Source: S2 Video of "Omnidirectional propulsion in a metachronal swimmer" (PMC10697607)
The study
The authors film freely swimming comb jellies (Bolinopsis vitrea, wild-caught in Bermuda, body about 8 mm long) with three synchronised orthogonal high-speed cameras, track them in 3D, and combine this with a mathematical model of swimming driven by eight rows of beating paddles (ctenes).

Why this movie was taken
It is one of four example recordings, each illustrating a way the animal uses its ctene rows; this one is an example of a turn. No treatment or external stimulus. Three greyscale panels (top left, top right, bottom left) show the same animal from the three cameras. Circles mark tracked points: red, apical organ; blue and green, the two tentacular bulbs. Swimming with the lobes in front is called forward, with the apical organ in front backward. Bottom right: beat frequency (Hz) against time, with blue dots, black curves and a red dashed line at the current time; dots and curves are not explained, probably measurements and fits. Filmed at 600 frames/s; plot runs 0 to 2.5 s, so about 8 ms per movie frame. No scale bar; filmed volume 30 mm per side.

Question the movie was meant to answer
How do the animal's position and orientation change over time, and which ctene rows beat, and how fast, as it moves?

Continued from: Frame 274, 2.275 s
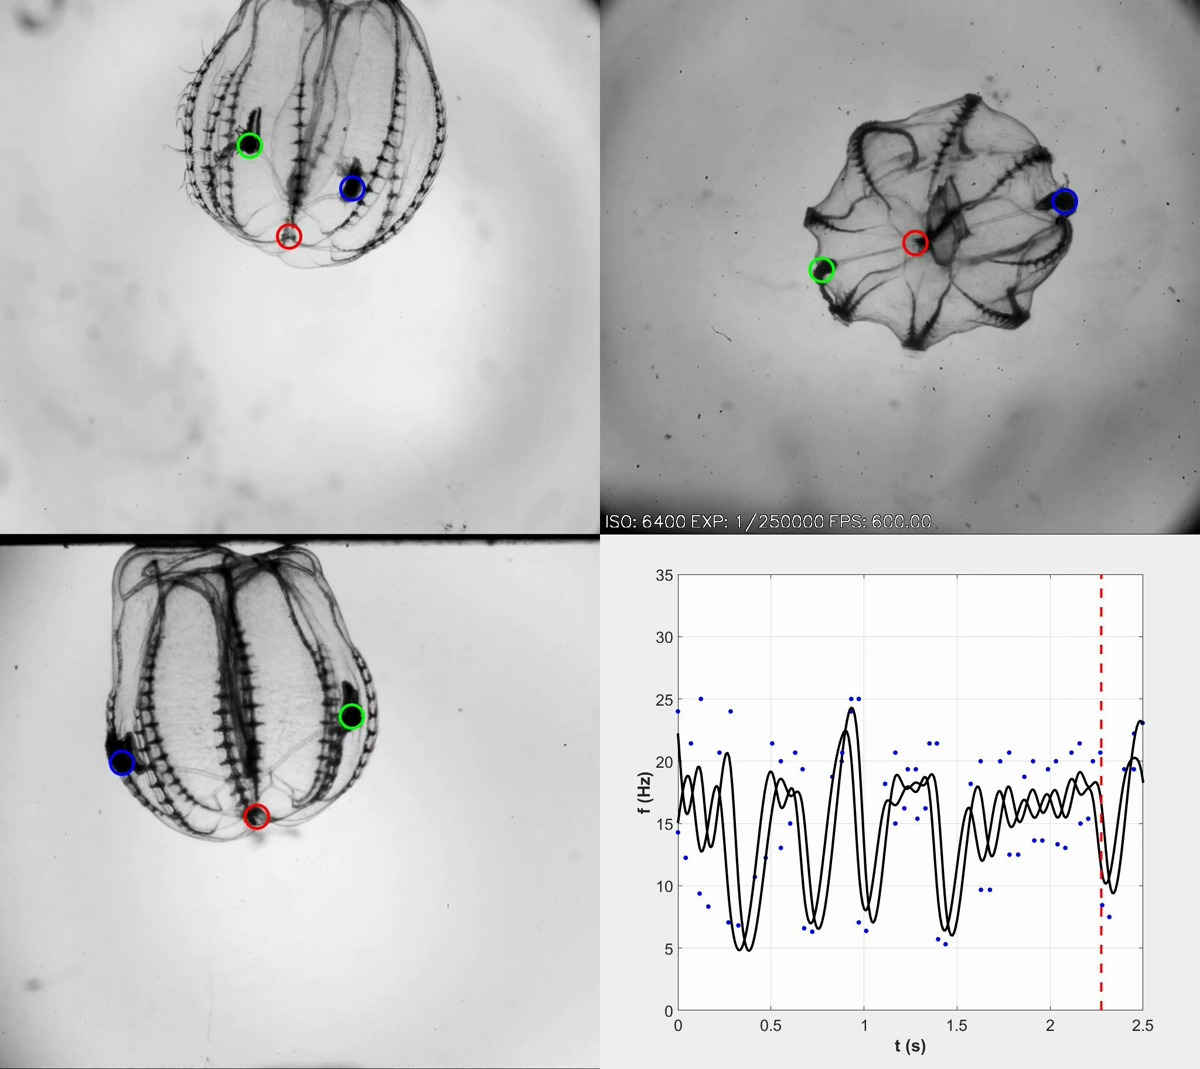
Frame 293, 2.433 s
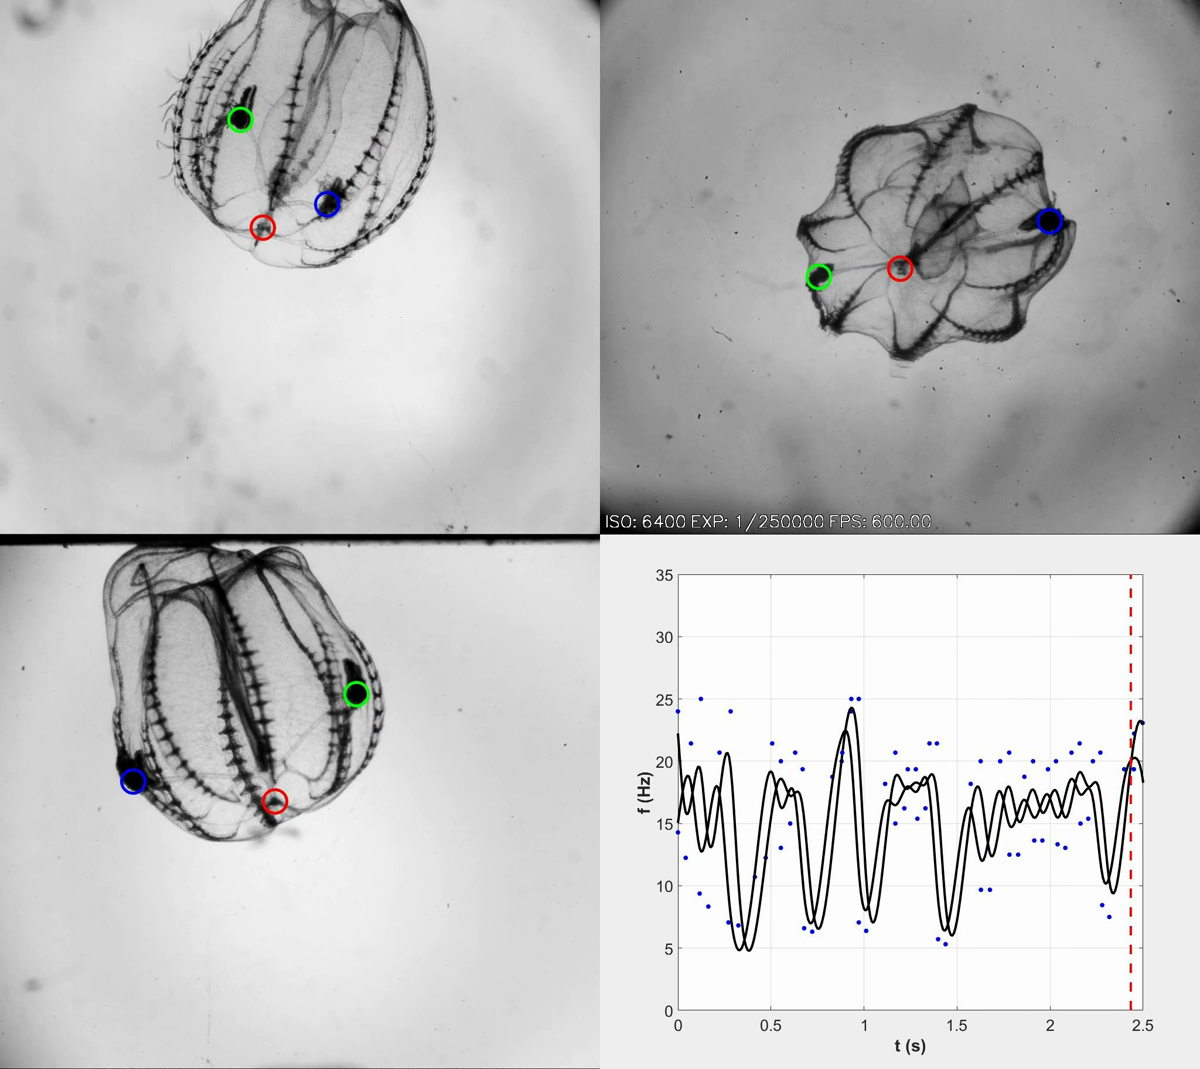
The animal turns straight through its fifth beat lull without clear slowing. In each series one beat stretches to 0.12–0.13 s (7.6–8.5 Hz), shorter than the earlier pauses, and the curves then climb to about 20 Hz. The axis swings in the two side views (about 8° and 10°) give roughly 12° of tip, or 70–75°/s, much like the previous interval. Waves on the driving row are missing for about 0.06 s and then resume, so inertia probably carries the body across the gap.

The green bulb still moves orally and the blue one apically. In the end-on view the apical organ moves away from the midpoint toward the green side while the bulb line turns only about 2°. Judged in three dimensions, the tip now lies mostly within the plane of the bulbs, unlike the early turn, which was shared equally between planes. The row nearer the green bulb may be contributing relatively more.

The opposite profile row stays folded, and no isolated wave is seen there as in the four deeper pauses. The apical organ, uppermost at the start, is now lowest in both side views: the animal has largely reversed its heading while its bulbs travelled about one body width.

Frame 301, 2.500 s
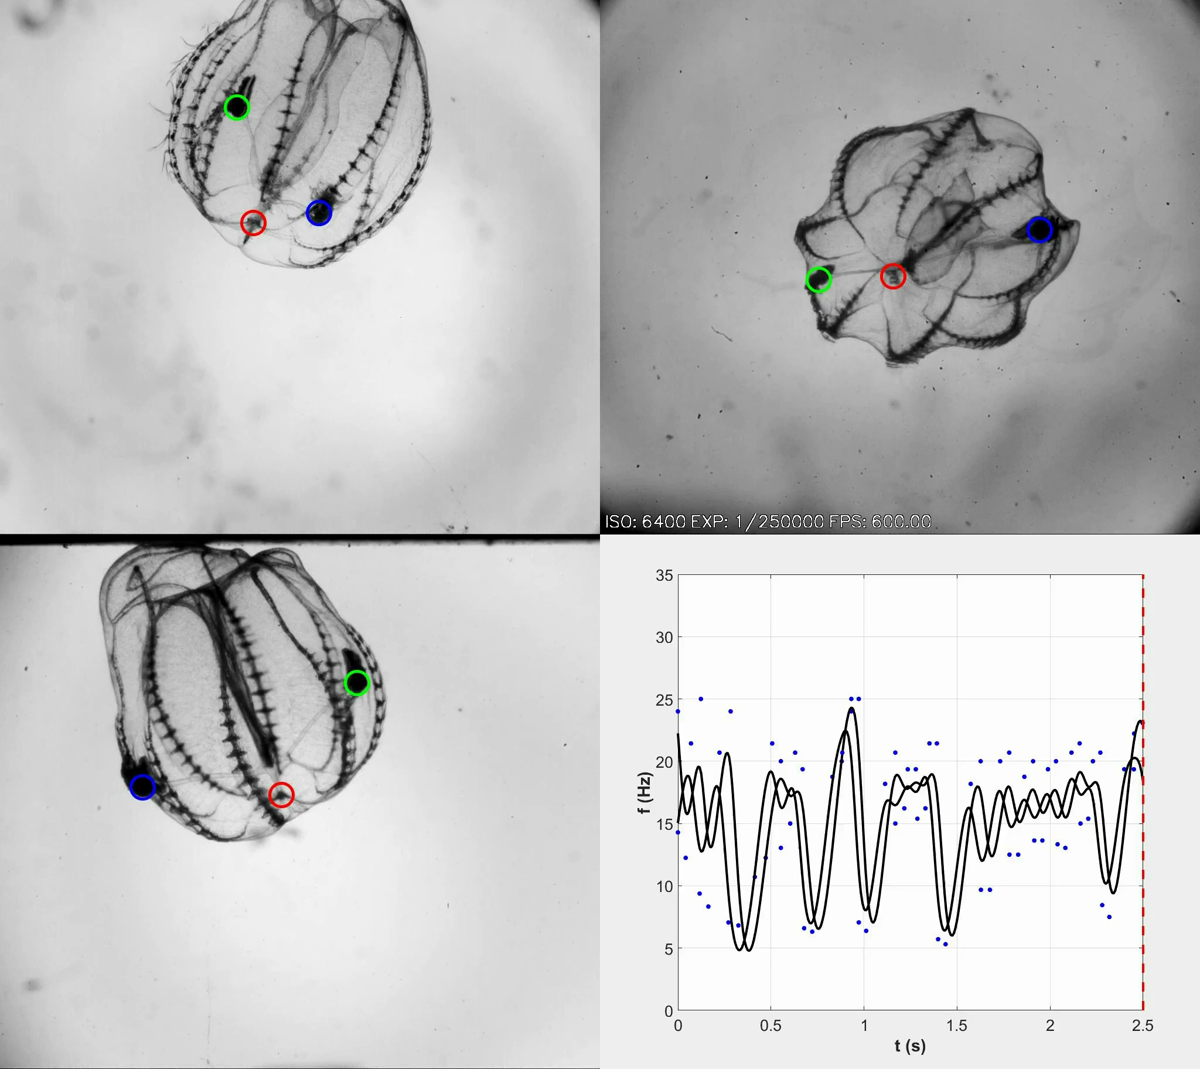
The animal is still turning when the recording ends, with no definite sign of braking. Over the last 0.07 s the axis swings in the two side views (about 3° each) combine to roughly 4°, or 50–60°/s. That is too short a span to separate reliably from the preceding 70–75°/s. The green bulb continues orally and the blue one apically, while the bulb line in the end-on view turns about 1°, so the body still tips with little spin.

The measured points sit near 19–22 Hz. The curves diverge to about 18 and 23 Hz, probably because fits are poorly constrained at their ends. On the green flank, splayed ctenes partly fold and reappear within about one beat, while the opposite profile stays folded.

The whole recording thus supports sustained drive by two adjacent rows beside the green bulb, with the other rows mostly at rest and firing only isolated strokes. As a rough estimate, viscous drag would need several tenths of a second or more to stop a body this size, longer than each pause, so coasting is plausible. The plot's two curves probably belong to the two driving rows, but it does not label them.

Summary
The comb jelly turns by beating two neighbouring ctene rows in one quadrant, beside the green bulb, while the other rows mostly rest. Waves run along the driving rows from the apical end orally. From 0 to 2.5 s the body rotated continuously at roughly 50–85°/s (mean near 65°/s), carrying the long axis through about 140°. The apical organ went from uppermost to lowest, while the bulbs' midpoint moved only about one body width. Spin about the long axis was slow, about 30° in all. Early on, the tip was shared equally between the bulb plane and the plane across it; later it lay mostly within the bulb plane. The pivot moved from the blue side to the oral half, and a lobes-first drift grew until about 1.4 s and then died away.

Each measured series contains 34 beats in 2.5 s (mean 13.6 Hz), mostly 15–25 Hz strokes mixed with longer ones. Four pauses are single beats stretched to 0.14–0.19 s (starting near 0.3, 0.7, 1.0 and 1.4 s); a fifth, near 2.3 s, is milder. From about 1.6 to 2.2 s short and long beats alternate. The turn never stopped.

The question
The movie answers most of this. Position and orientation are clear: the frames at 0.000, 0.850, 1.425, 2.133 and 2.500 s show a nearly complete reversal of heading, and three views exclude a mere change of projection.

Which rows beat is visible in the near end-on views (around 0.5–1.0 and 1.8–2.2 s): two adjacent rows beside the green bulb beat repeatedly. Others lift only in isolated single waves, for example along the blue flank at 0.62–0.77, 0.98–1.15 and 1.44–1.65 s. The apical organ tips toward the flank of the beating pair, as expected if it supplies the torque.

How fast they beat is given by the plot if, as seems likely, its two curves are these two rows: timings of visible waves on the green-flank row match plotted beats. The curves are unlabelled, so which is which stays open, and the resting rows are not plotted.

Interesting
1. The driving pair pauses for one long beat while rows elsewhere fire a single stroke, in all four deep pauses. In ctenophores each balancer cluster paces one quadrant, and in *Mnemiopsis* larvae one nerve-net neuron contacts the balancers of all four quadrants (PMC12912722). A body-wide signal might briefly interrupt the pair and trigger the rest. Moderately sure of the coincidence, which is not perfect: two isolated strokes came without a pause. The cause is a guess; imaging balancer cilia while filming all eight rows would test it.

2. The turn outlasts the pauses. Driving waves stop then, and the rows that fire include the opposing side, so inertia is the likelier bridge. A weak slowing about 0.1 s after long beats cannot be separated from measurement error. Filming how the body coasts after all rows stop would settle it.

3. The driving rows sometimes beat in doublets, about 0.05 s and then 0.07–0.10 s, which the fitted curves smooth away. This may reflect two interacting pacing inputs or a recovery limit in the pacemaker. Tentative; beat timing recorded at the balancer and along the row would show where the alternation begins.

